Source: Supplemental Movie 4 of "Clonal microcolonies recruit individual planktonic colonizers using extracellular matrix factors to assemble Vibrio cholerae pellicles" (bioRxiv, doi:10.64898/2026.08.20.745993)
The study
The authors image Vibrio cholerae pellicles, bacterial communities at the air-liquid interface of a thin liquid layer, by spinning disk confocal microscopy, and ask how single planktonic cells join them and whether quorum sensing matters.

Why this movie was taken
Wild-type (WT) pellicles were grown to the microcolony stage, then ΔmshA cells, which lack Type IV MSHA pili, were spiked in. The ΔmshA cells came from overnight cultures, diluted and pre-cultured for different times to vary their quorum-sensing state. Three panels, left to right: 3 h, 5 h and 7 h pre-culture. WT cells (constitutively red fluorescent) are shown in white, labelled WT microcolonies; spiked-in ΔmshA cells (constitutive green fluorescence) are green, whether swimming or attached. The view is the interface plane. The printed clock runs from 00:00:00 to 00:00:13, probably h:min:s, so about 13 s in 232 frames; the format and the time since spike-in are not stated for the movie. Scale bar 10 µm.

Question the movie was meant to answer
Where are the spiked-in cells relative to the microcolonies, which of them move or stay in place, and does this differ with pre-culture time?

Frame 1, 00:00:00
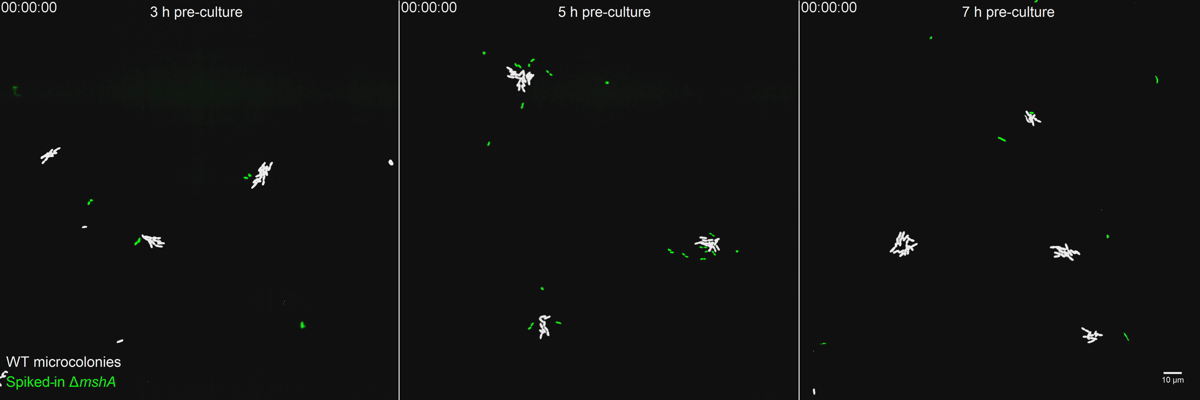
Vibrio cholerae is building a pellicle at the air-liquid interface, and here it is still at the microcolony stage: each WT cluster is a small, roughly flat group of curved rods, about 10-20 µm across and loosely enough packed that single cells can be made out. In other work, V. cholerae biofilm cells are held together by Vibrio polysaccharide and matrix proteins such as RbmA, while planktonic cells swim with a single polar flagellum. Quorum sensing normally shifts this balance: at low density AphA favours biofilm genes, and at high density HapR represses them. Pre-culture time should therefore set the newcomers' quorum-sensing state, although cells diluted from overnight culture may carry over some of their earlier state. Because the newcomers lack MSHA pili, any that stay must hold on by other means.

At this moment ΔmshA cells lie both beside WT clusters and alone in open interface. With 5 h pre-culture, several surround each microcolony; with 3 h and 7 h there are only a few, including one 7 h cell overlapping the edge of a cluster. These are single fields, and the number of cells added may differ. One frame cannot separate attached cells from swimmers passing by, so persistence over the coming seconds is the test.

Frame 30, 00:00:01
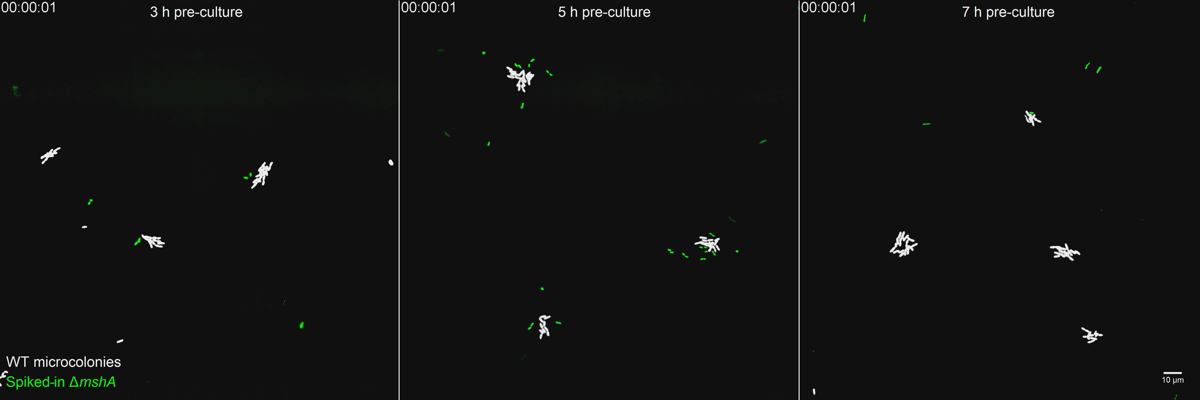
The ΔmshA cells now separate into residents and swimmers, and the balance differs between pre-cultures. After 3 h, the few bright cells all stay, both beside WT clusters and alone on the open interface, and no swimmer is seen; the isolated pair, though, rocks by about 20° around its spot. After 5 h, the groups around all three microcolonies persist, most shifting less than 0.2 µm, while a few others cross the open interface; one isolated cell moves off and is gone. After 7 h, nearly every cell has been replaced by others passing through at roughly 75 µm/s. One circles clockwise in loops about 25 µm across, and another swims up to the left-hand microcolony and drops from view at its edge. The one exception is the cell at the upper cluster's edge, which stays put.

Such rapid turnover fits flagellar swimming, since the microcolonies show no shared drift. The residents are probably held, because even a nonswimming rod should jiggle by about a micrometre, but the rocking pair is held less rigidly than the 5 h cells. They lack MSHA pili, so something else must retain them, perhaps matrix or trapping at the interface. Some residents touch no visible WT cell, so contact with a microcolony is not required.

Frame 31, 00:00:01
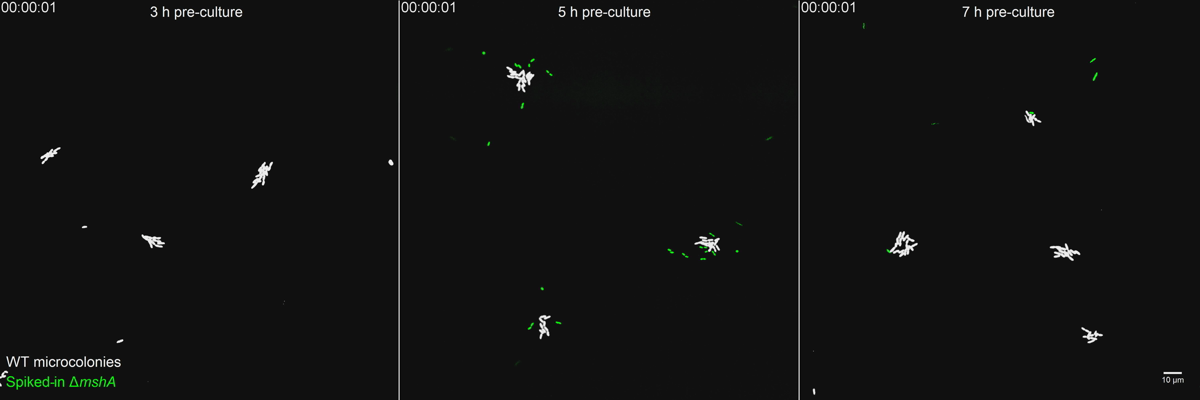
The swimming ΔmshA cells advance only about 3-4 µm here, so individual runs can be followed. After 7 h, two neighbouring cells appear to head in opposite directions, which favours flagellar propulsion over flow. Another swimmer dims as it moves, probably leaving the interface plane. At the edge of the left-hand microcolony a cell comes back into view where one had dropped out of sight moments earlier, so it is probably the same cell, hidden meanwhile by the WT cells or just out of plane; whether it stays is untested. The earlier cell on the upper cluster remains. After 5 h, the residents around all three WT microcolonies hold their positions while dimmer swimmers shift past.

After 3 h, every bright ΔmshA cell disappears at once, both beside clusters and alone, while the WT cells do not change. Widely separated cells are unlikely to detach together, and the background haze goes too, so a lost or dimmed ΔmshA signal is more likely than dispersal. Until those cells reappear, the earlier conclusion that the 3 h cells are residents is provisional.

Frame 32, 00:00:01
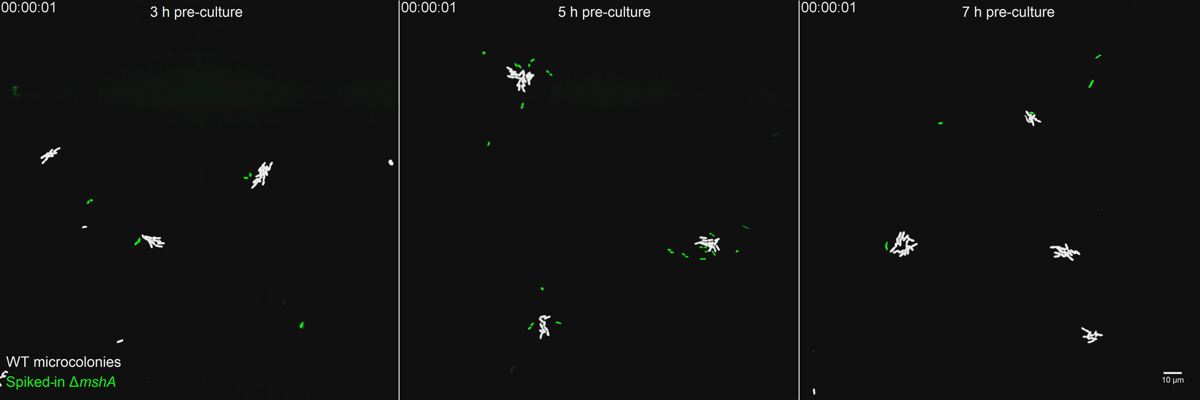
After 3 h, the ΔmshA cells never left. They reappear together beside the same two WT clusters and alone on the open interface, so their disappearance was a brief loss of signal and the earlier reading of them as residents stands. Most sit as close pairs, some end to end like newly divided sisters. The isolated pair comes back turned by about 20°, so it stays in place without being rigidly fixed. The pair beside the right-hand cluster leaves a small gap to the nearest WT cell, so any tether would have to be unseen matrix or the interface itself. A dim object far from these cells, present since the start, returns with them and is probably a stationary cell out of focus.

After 7 h, the two neighbouring swimmers move apart by roughly 3-4 µm each, confirming opposite headings and therefore self-propulsion. If the frames are adjacent, that is about 50-70 µm/s, plausible for the polar flagellum. The cell at the left-hand microcolony moves nearly 4 µm along its edge, so it has not settled, while the upper cluster's cell stays. After 5 h, residents hold as a few swimmers advance or leave.

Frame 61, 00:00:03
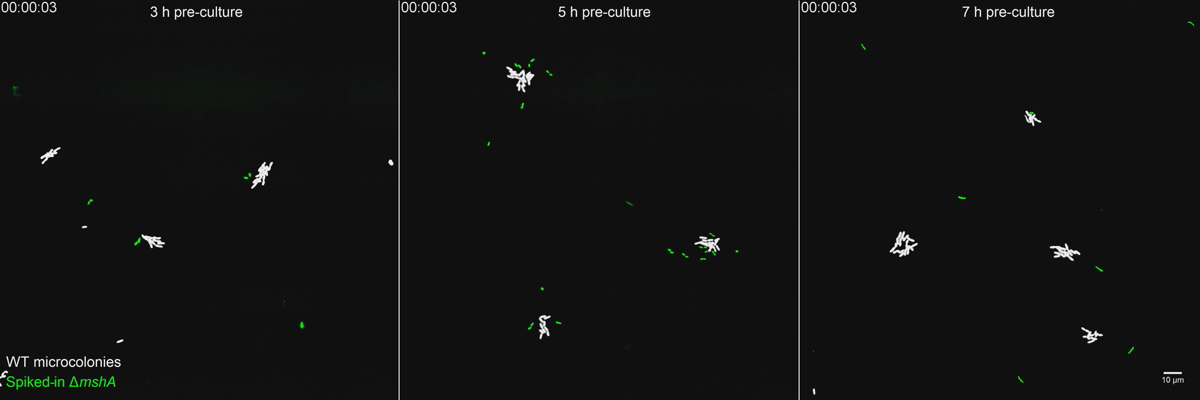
After 7 h, ΔmshA cells reach WT microcolonies, and one even pauses beside them, but none is seen to join. The cell at the left-hand cluster runs up its edge, halts for about 0.4 s some 3-4 µm from the nearest WT cell, then swims back in and drops from view at the cluster's edge. WT cells hide whatever overlaps them, so it may have slipped beneath, stuck out of sight or left the plane. Another swimmer first appears right at the lower cluster's edge, probably from beneath it, and a third grazes the right-hand cluster within about 2 µm without losing its roughly 70 µm/s. Encounters therefore occur, so what seems to be missing is a visible lasting hold, possibly because cells at higher density make less adhesive matrix; losing MSHA pili alone would not explain the residents in the other panels. The cell on the upper cluster remains the exception.

After 5 h, residents around all three clusters keep their places while a few swimmers cross. One swimmer comes up beside a resident near the upper cluster and soon leaves, so nearby settled ΔmshA cells do not guarantee capture.

After 3 h, every resident stays and no swimmer appears, while the isolated pair keeps rocking about its spot.

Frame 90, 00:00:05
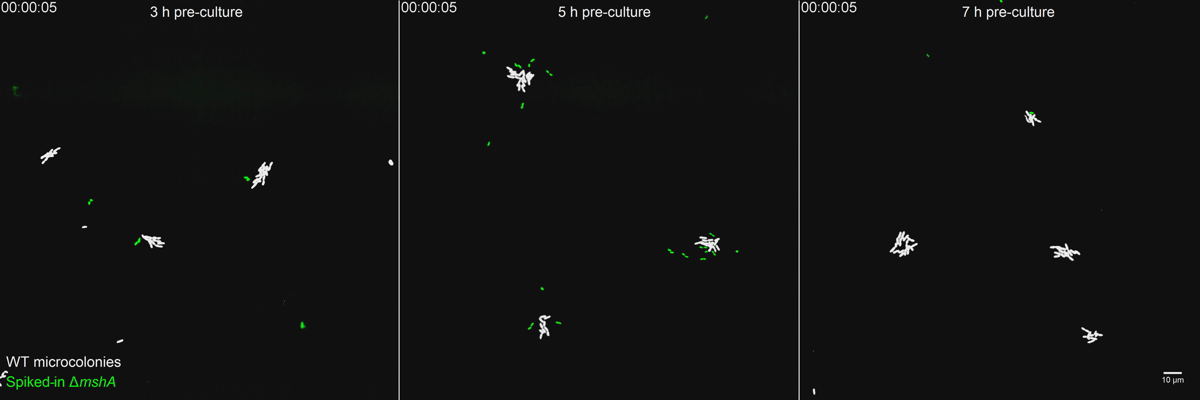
After 7 h, ΔmshA cells keep swimming through the interface plane without being caught. One small cell, followed as a single track, runs down past the right-hand WT cluster, coming within about 8 µm of its edge. It covers roughly 24 µm in half a second and continues at a steady 45-50 µm/s, so nothing visibly slows it at that distance. This supports the earlier speed estimate without relying on adjacent frames. By the end only one dim swimmer remains besides the cell held on the upper cluster; since swimmers come and go throughout, the lull is more likely traffic in and out of the plane than a loss of motility.

After 5 h, residents around all three clusters hold while occasional swimmers pass. After 3 h, the pair beside the right-hand cluster rearranges: one cell swings abruptly around its stationary neighbour, then folds against it so that the two look like one. It stays in view throughout, so it has turned on a tether rather than detached. A flexible link at one point, moved by thermal motion or by a flagellum that still turns, would produce this.

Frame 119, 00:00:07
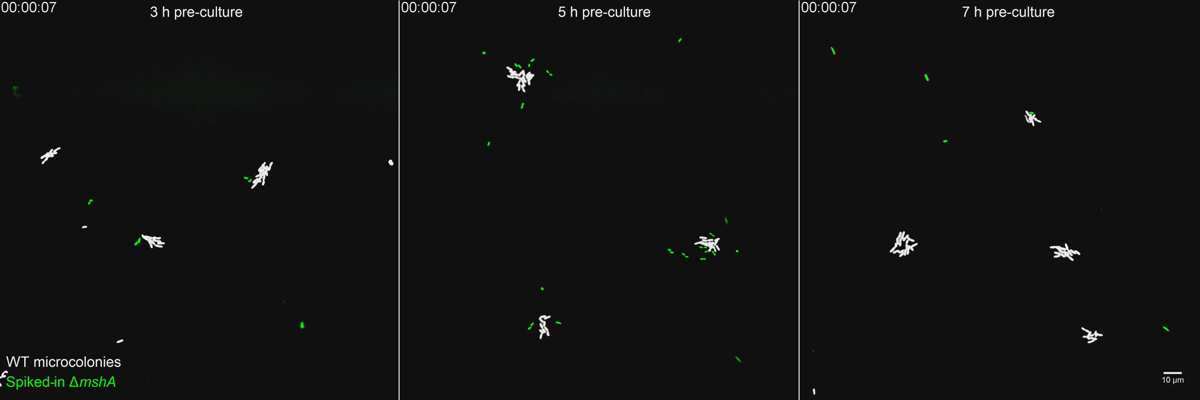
After 7 h, the swimmers come back, which supports reading the lull as traffic in and out of the interface plane rather than lost motility. Fresh ΔmshA cells appear within about half a second, are replaced by others, and four are now scattered across open interface. None visibly touches a WT microcolony here, so this interval shows motility but does not test capture again. The cell on the upper cluster is still held, about 7 s in.

After 3 h, a motile ΔmshA cell appears for the first time. It runs past the lone resident far from the clusters at about 33 µm/s, coming within about 5 µm, and fades without stopping, so this pre-culture has not abolished swimming. Beside the right-hand cluster, the folded cell swings out again on the side nearer the WT edge, and the pair reads as two.

After 5 h, residents around all three clusters keep their places, and a dim cell now appears some 15 µm from the right-hand one. Far from the clusters, a dim ΔmshA cell bends counterclockwise, fades for about 0.3 s, then reappears about 10 µm away as if closing a loop. It is probably one cell circling near the interface.

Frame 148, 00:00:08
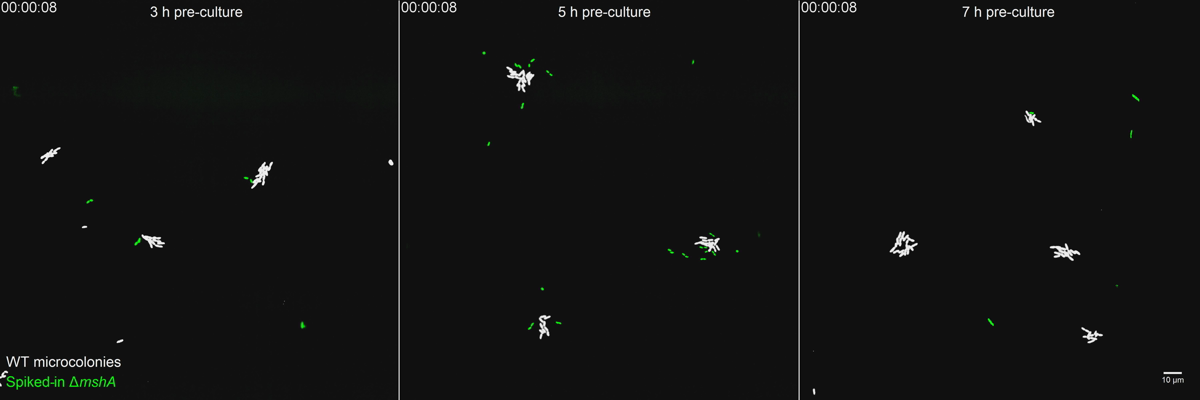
After 7 h, ΔmshA cells test WT cells again and none is seen to stay. One swimmer skims the top of the left-hand microcolony within about 2 µm of its edge and turns away counterclockwise in a single run at about 70 µm/s. Another meets an isolated WT cell near the field's edge, overlaps it and comes out on the far side; moments later a ΔmshA cell lies alongside that same WT cell and then leaves too. The cell on the upper cluster remains held, so proximity, and even apparent contact, does not by itself produce attachment.

After 5 h, the dim cell near the right-hand cluster proves to be a swimmer: it heads away in a gently curved run of nearly 50 µm in under a second, about 60 µm/s, then fades. Some 5 h cells are therefore fully motile while residents hold around all three clusters. The far ΔmshA cell can be followed without a break through about one and a half counterclockwise turns, in loops about 10 µm across at some 30 µm/s, so it is one cell circling near the interface. Hydrodynamic drag at a boundary can curve flagellar swimming without MSHA pili.

After 3 h, the residents stay; the mobile cell beside the right-hand cluster settles with one end against the WT edge.

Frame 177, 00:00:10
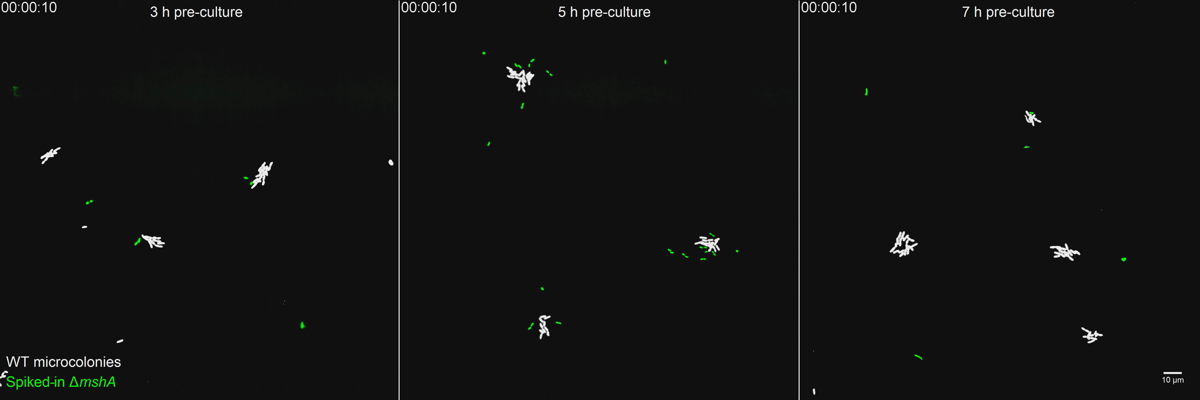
After 3 h pre-culture, another motile ΔmshA cell crosses open interface far from the clusters, covering about 30 µm in half a second (nearly 60 µm/s) before it dims, and one more appears briefly near the field's edge. Some 3 h cells are therefore fully motile, yet no resident detaches. The mobile cell beside the right-hand cluster steps about a micrometre farther along the WT edge and stays against it, so its hold allows shifts in position.

After 7 h, two swimmers run side by side at roughly 75 µm/s and leave. A third ΔmshA cell lingers for about a second in open interface, some 25 µm from the nearest WT microcolonies, then moves off by roughly 14 µm. It was perhaps weakly trapped or reorienting at the interface, so a brief pause is not attachment. The cell on the upper cluster stays.

After 5 h, residents hold. A dim swimmer comes within about 10 µm of one near the lower cluster and vanishes, while the distant cell continues to circle counterclockwise, now in loops about 8-10 µm across.

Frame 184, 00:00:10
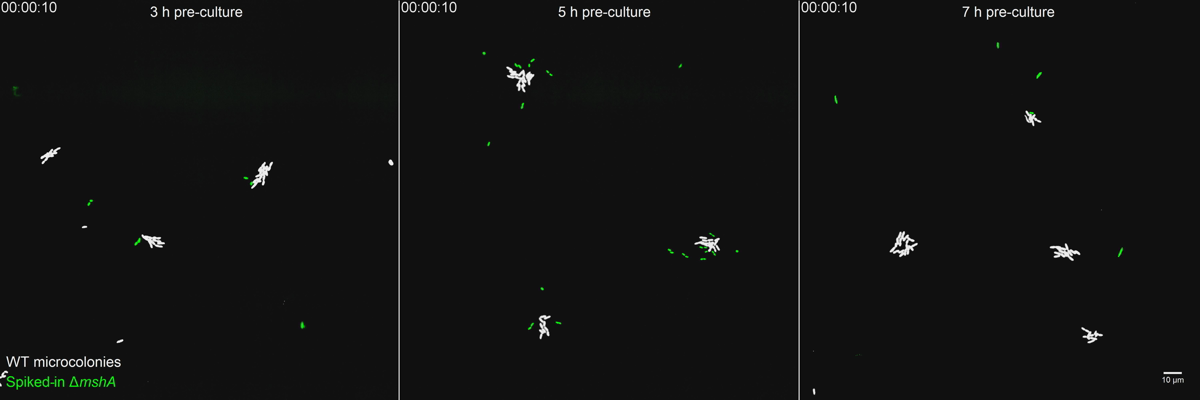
After 7 h, the swimming ΔmshA cells show how the interface probably steers them: their paths bend, mostly the same way. One cell, far from any WT cluster, makes a smooth U-turn about 16 µm across in roughly 0.4 s (nearly 70 µm/s), its body staying aligned with its heading. Three others also curve counterclockwise in this view, as does the distant 5 h cell, now moving more slowly. A shared handedness is expected when a rotating flagellum and counter-rotating body swim beside a boundary, so it strengthens the hydrodynamic explanation and argues against random reorientation.

One 7 h cell curves away from below the upper cluster and disappears, while another turns toward it, still nearly 20 µm short. A compact cell that hardly moved beside the right-hand cluster, some 20-25 µm away, dims before an elongated one appears nearby; it may have tipped over or been replaced.

All 3 h and 5 h residents, and the held 7 h cell, stay put.

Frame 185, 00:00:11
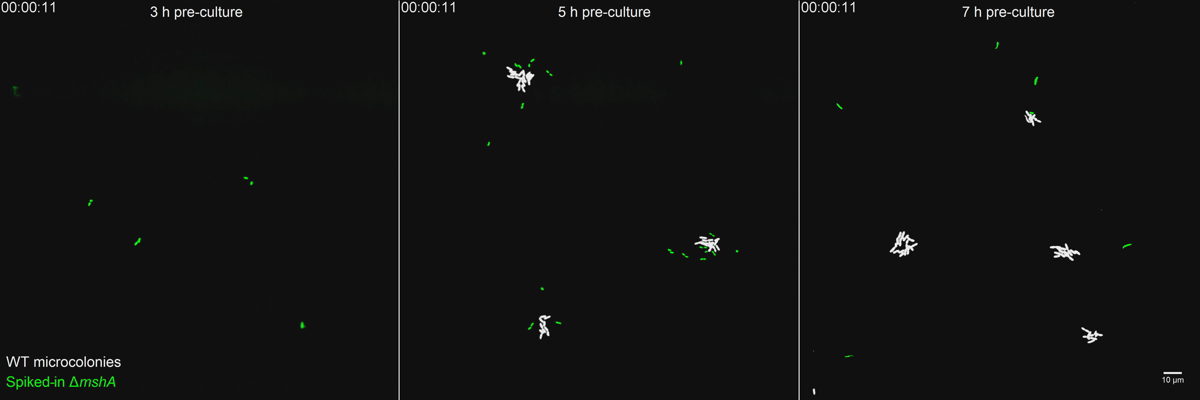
After 7 h, most swimming ΔmshA cells keep curving the same way, but not all. The swimmer above the upper WT cluster and the one far to its left both move about 4 µm while turning counterclockwise, as expected beside the interface. The elongated cell near the right-hand cluster seems to swing clockwise as it advances a similar distance. It may be a backward-swimming cell, since reversing a polar flagellum can flip the curvature, but two positions cannot settle that. The cell at the upper cluster's edge is still held.

After 3 h, the WT signal disappears from all clusters and isolated cells at once, while the ΔmshA residents beside them keep their positions and poses. A clean detachment of every WT cell is implausible, so this is probably another brief loss of signal, now from the WT reporter; their return would confirm it. Meanwhile contact with WT cells cannot be judged there.

After 5 h, residents hold and the distant swimmer moves only about 2 µm.

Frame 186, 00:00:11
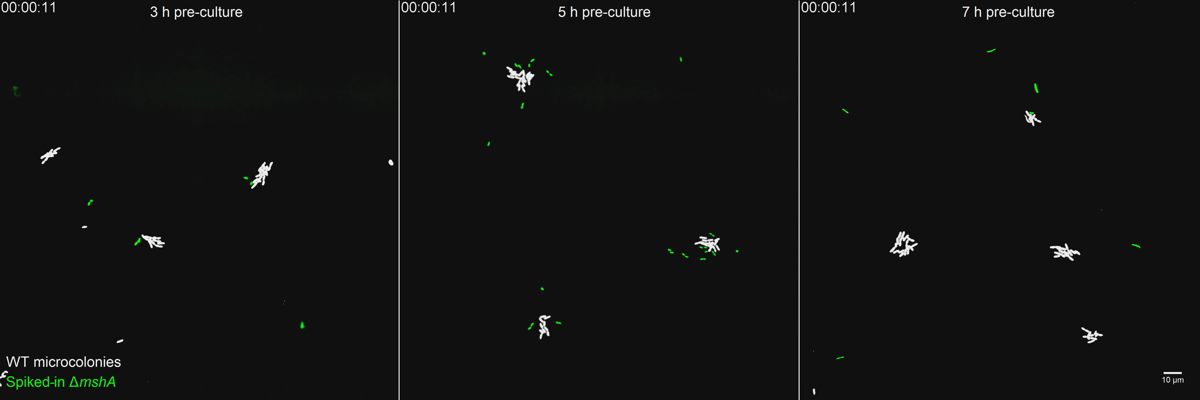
After 3 h, the WT clusters and isolated WT cells return together in their earlier positions, confirming a brief loss of reporter signal rather than detachment. The ΔmshA residents keep their places throughout. The nearer cell beside the right-hand cluster, which lay clear of the WT cells early on, is now partly covered by a WT rod at the cluster's edge: it has shifted into contact or overlap in projection. Its partner lies clear, and the isolated pair touches nothing visible, so direct contact is still not required for staying.

After 7 h, four swimmers advance about 4 µm, all turning counterclockwise, including one now roughly 12 µm from the upper cluster, where a capture could soon be tested. The elongated cell moves about 5 µm away from the right-hand cluster and turns clockwise again. This third position makes opposite handedness more convincing, consistent with backward swimming, though its flagellum is unseen.

After 5 h, residents hold while the distant swimmer creeps about 2 µm.

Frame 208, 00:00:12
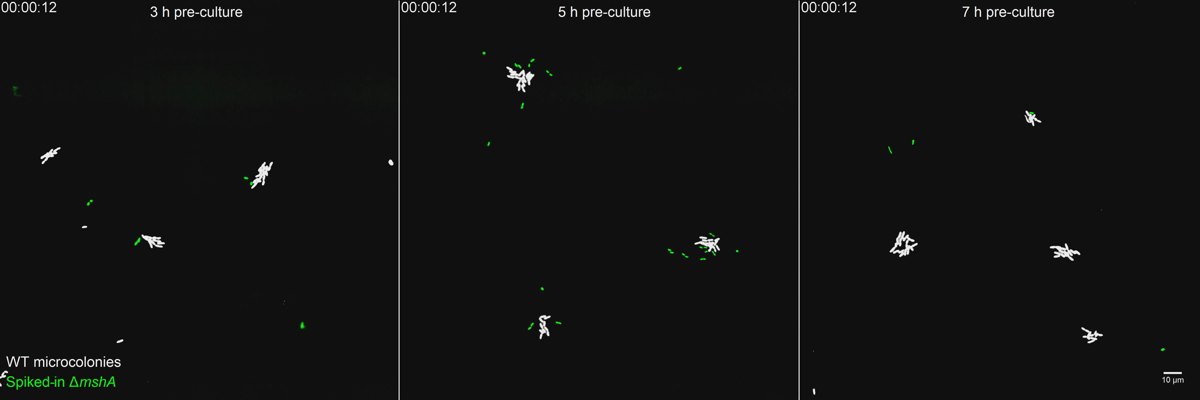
The awaited capture test comes, and the 7 h swimmer is not caught. It sweeps past the upper WT cluster at roughly 75 µm/s, coming within about 8 µm of its edge, keeps its speed, and bends counterclockwise away before fading. Without visible contact this is a near miss, so it cannot show that the cluster surface is non-sticky, while the cell already held there stays. Other swimmers cross between and beyond the clusters, and none remains.

The clockwise-turning cell near the right-hand cluster shortens to a compact spot, barely moves, and dims. It has probably tipped end-on, perhaps as it reversed, which makes my earlier idea that a compact cell there tipped over more plausible than replacement.

After 5 h, the distant swimmer traces most of a counterclockwise loop about 12 µm across in roughly a second, strong evidence for one cell circling at the interface. It keeps swimming while all 5 h and 3 h residents hold their positions.

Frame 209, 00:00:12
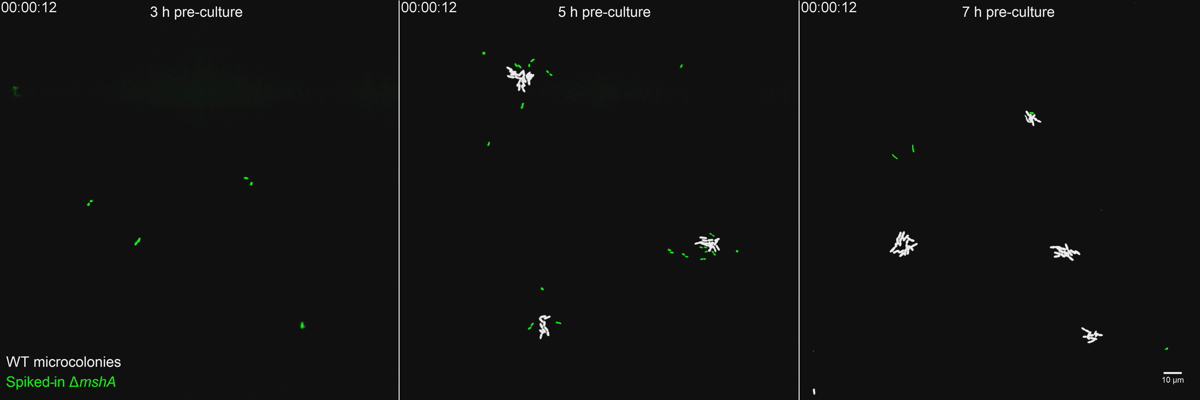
With 3 h pre-culture, the WT reporter goes dark again in every cluster and isolated cell at once, while the ΔmshA residents keep their places and poses. Since the same loss reversed earlier, this is almost certainly a dropout rather than dispersal. It is still useful: without the WT overlay, the nearer cell beside the right-hand cluster appears as a complete oval, so a WT rod had been covering one end of it. That supports touching or overlap in projection, but cannot show adhesion.

After 7 h, three ΔmshA cells swim on. One of two neighbours moves about 4 µm while its body swings counterclockwise, again the turn expected beside the interface; the other two move roughly 3 µm each. The neighbours are about 50 µm from the nearest WT cluster, so attachment is not tested. The cell on the upper cluster remains held.

After 5 h, residents hold while the distant cell shifts about 2 µm.

